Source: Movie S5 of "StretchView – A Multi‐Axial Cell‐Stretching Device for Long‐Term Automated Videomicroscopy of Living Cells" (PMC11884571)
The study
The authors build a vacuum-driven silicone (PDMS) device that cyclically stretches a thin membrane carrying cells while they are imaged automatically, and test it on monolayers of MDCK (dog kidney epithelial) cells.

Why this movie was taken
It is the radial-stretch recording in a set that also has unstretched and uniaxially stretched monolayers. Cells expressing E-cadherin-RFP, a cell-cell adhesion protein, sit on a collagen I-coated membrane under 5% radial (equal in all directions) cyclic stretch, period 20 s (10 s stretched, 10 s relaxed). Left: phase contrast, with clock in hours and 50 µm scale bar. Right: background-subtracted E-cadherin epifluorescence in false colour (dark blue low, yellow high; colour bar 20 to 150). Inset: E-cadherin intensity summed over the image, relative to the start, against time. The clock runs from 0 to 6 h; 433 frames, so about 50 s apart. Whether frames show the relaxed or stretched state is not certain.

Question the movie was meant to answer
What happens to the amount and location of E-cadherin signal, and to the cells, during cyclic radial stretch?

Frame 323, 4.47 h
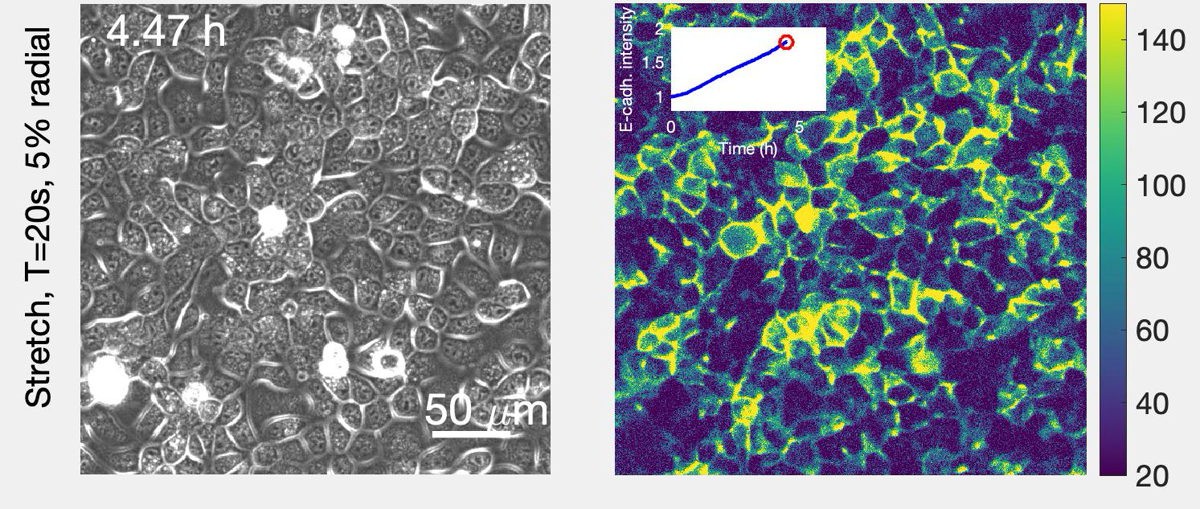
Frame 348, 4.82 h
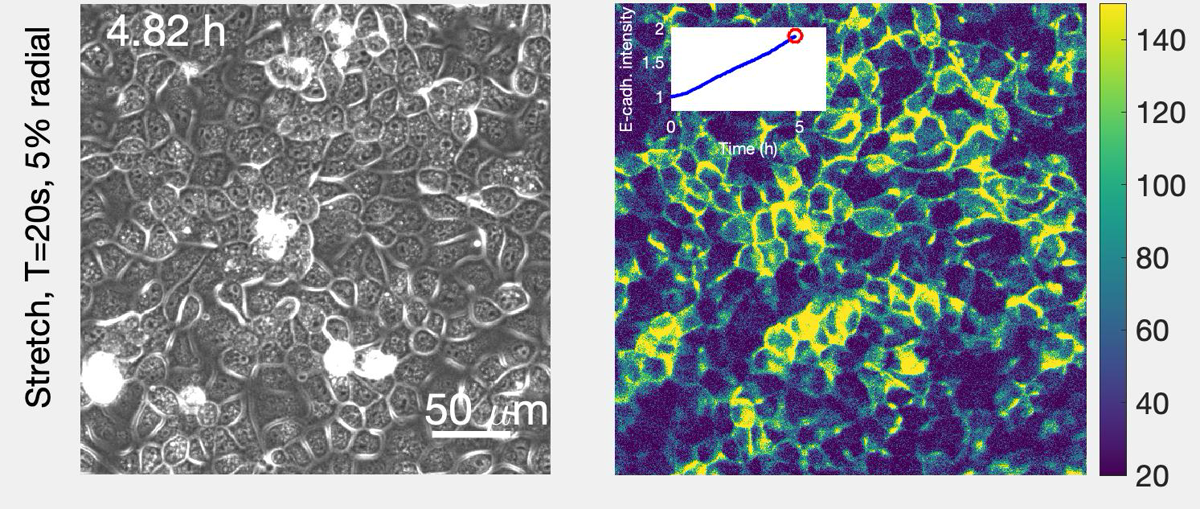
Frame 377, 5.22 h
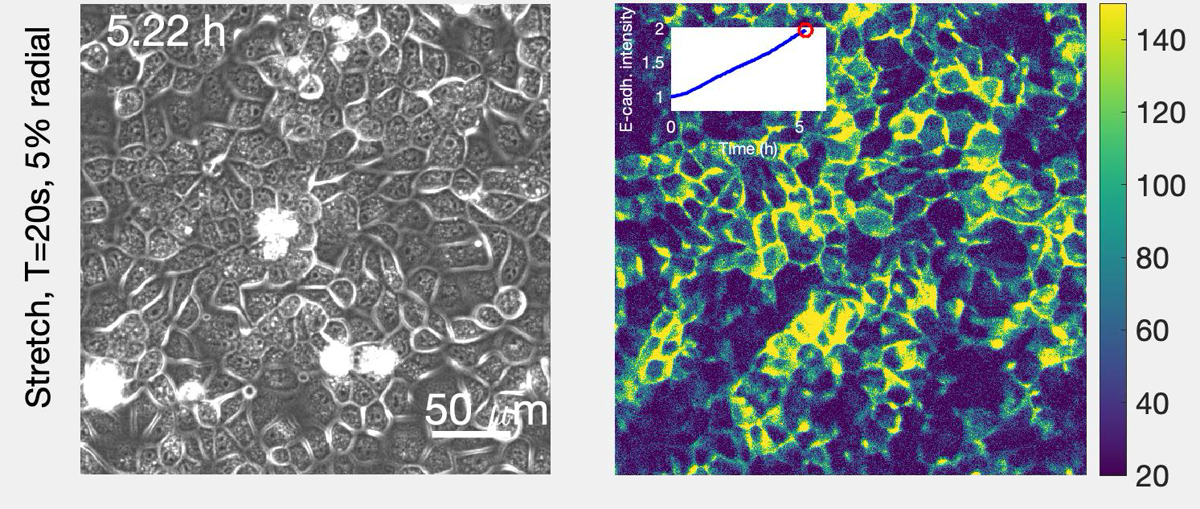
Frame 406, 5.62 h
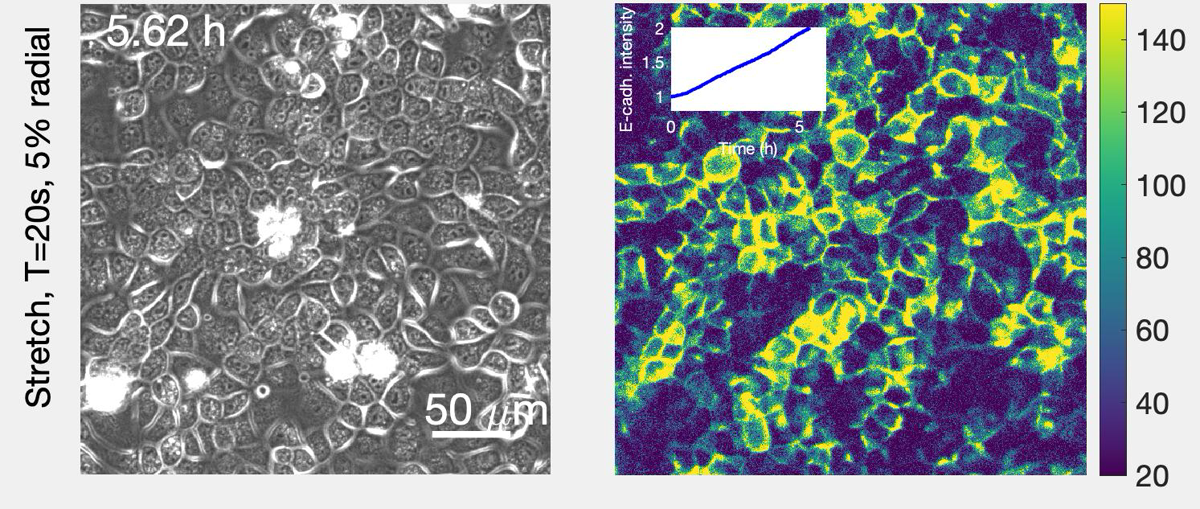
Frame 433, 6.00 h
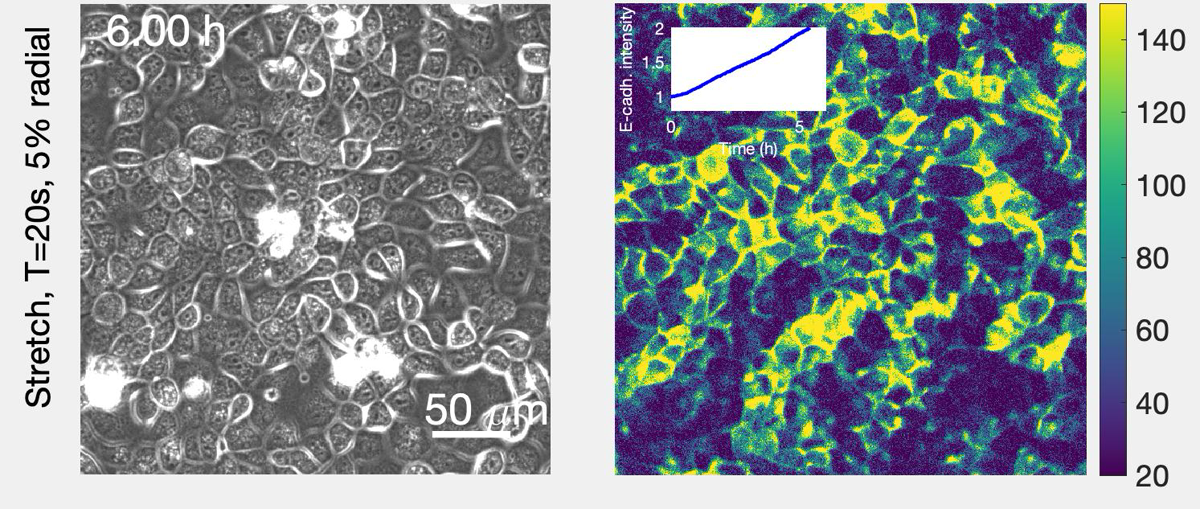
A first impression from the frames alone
Later deaths occur directly beside earlier deaths. Seen: after only two clear in-field deaths in about 4 h, a central cell condenses (about 4.15-4.3 h). A one- or two-cell body condenses beside the knot by 4.28 h, and the cell touching it becomes refractile after 4.40 h. The immediate right neighbour of the dead central cell turns refractile at about 5.65 h. Two of the late deaths therefore abut an earlier corpse. Established: in other epithelia, an apoptotic cell often triggers ERK pulses that protect its neighbours for a time, which would predict the opposite spacing. Inference: repeated loading of the contacts around a stiff, unshed corpse, signals from the corpse, or a shared overcrowded or lineage neighbourhood could make death spread locally. The number of events is very small.

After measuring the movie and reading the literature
Dying cells near corpses: no strong contagion
In a rhythmically stretched kidney-cell sheet, two of four late deaths start about two cell widths from an earlier corpse, but across the wider field only 17 of 71 new bright bodies appear near an older one, no more than chance and the uneven spread of deaths predict.

What could not be tested comes first: there is no death marker, no ablation, no second radial recording, and the control movies hold too few deaths to compare. Cause and mechanism are therefore untested.

What is seen: four cells in this radially stretched MDCK sheet become bright, refractile bodies late in the movie, at frames 297-298, 299-302, 321-323 and 406-408. Two of the four lie near an earlier corpse, but neither clearly touches it at onset. Centres are about 34 and 36 um apart, roughly two cell widths. Two intact nucleated cells separate the right-hand cell from the central corpse, and a thin cell appears to separate the pair until they meet near frame 350. Against this, two lobes that join the central corpse at 336-362 could be touching deaths or blebs.

The order of events weakens contagion for the pair: its second cell was already round, raised and granular before its partner became refractile.

Movie S2 shows the same recording over a wider field. There 17 of 71 new persistent bodies arose within 40 um of an earlier one, against 13.3 expected from uniform positions and 20.0 from the uneven density of deaths; after curation it is 12 of 59 against 9.9 and 15.7. Shuffling onset times gives no excess of close pairs. One measurement points the other way: 26 of 71 within 50 um exceeds the uniform expectation of 19.2 (p=0.035, uncorrected). It disappears under the uneven-density null and after curation.

How strong a spread would have been noticed? With 30% of deaths placed beside a corpse, the three tests detect it in 92-99% of simulations. With 15%, detection falls to 73%, 62% and, for the uneven-density test, 20%. So strong spread is excluded in this one recording; weak or strictly contact spread is not. Protection of neighbours is not shown either. Crowded, raised patches plus chance suffice, but crowding as the cause is inference.

The same detector finds no clear corpse-like onset in the uniaxial movie and at most one or two possible deaths in the unstretched one, so dependence on stretch is not testable.

A side result: by S2's clock the main movie advances 100 s per frame, not 50 s, so delays may be half the true value. Which clock is wrong is not shown.

The passages of the paper read do not report death spacing. Figure S4 could not be displayed. The nearest opened result is the extrusion cascade in EGFR-mutant fly embryos; PMC8590049 reports the opposite effect, protection. I score this low.

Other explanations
1) Weak spread by corpse signals or by loading around the corpse (about 10%). For: the 50 um excess over uniform positions (26 of 71, p=0.035). Against: gone under the uneven-density null (27.8 expected, p=0.72), after curation (19 of 59, p=0.10) and in the Knox test. But the uneven-density test finds 15% spread only 20% of the time, and its smoothing can absorb real clustering.
2) Protection of neighbours through ERK/FGF (about 5%). For: curated 2 of 59 within 20 um against 4.0 expected (uneven density). Against: inside the null range, and the detector is blind next to corpses; all-event count 6 of 71 within 20 um is not low.
3) One corpse swelling or blebbing and counted twice: likely for the lobes at 336-362; excluded for the pair and the right-hand cell, which start as separate bodies.
4) Mitotic rounding misread as death: possible for the right-hand ring (about 15% for that event); no two daughters are visible by the last frame.
5) Effect specific to radial stretch: untested, because controls hold too few deaths.

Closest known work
PMC10108703 (opened in passages) is the nearest opened: in EGFR-mutant fly embryos, sporadic extrusion starts a cascade of extrusions and clustered apoptosis sensitises the tissue. Same: local spread of cell loss. Different: organism, mutation, scale, no cyclic stretch.
PMC8590049 (opened in passages): cells under apoptotic stress release FGF2 and transiently protect neighbours through MEK-ERK; predicts the opposite spacing; no stretched MDCK sheet in what I read. Its reference list names two ERK-feedback papers on apoptosis-induced survival and epithelial sealing, which I did not open.
PMC11308913 (abstract only): measures apoptosis-induced ERK waves in MCF10A.
PMC11884571 (source, passages): no death analysis found.
Five searches found no paper on death spacing in cyclically stretched MDCK. What is left as new is only a negative count from one recording.

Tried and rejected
A low-threshold detector gave 188 tracks including halo edges and rounded live cells; replaced by a stricter one with a gallery. The 50 um excess (p=0.035) was not kept because it fails the uneven-density null, curation and the Knox test. S6 as an independent repeat was rejected because it overlaps the same field. My earlier statement that the controls held no clear deaths came from sampled frames; the detector run leaves 1-2 possible deaths in S3. My earlier power figures were against the uniform null only; power against the uneven-density null is lower at 15% spread. No frozen frames. Saturated corpses hide internal structure.

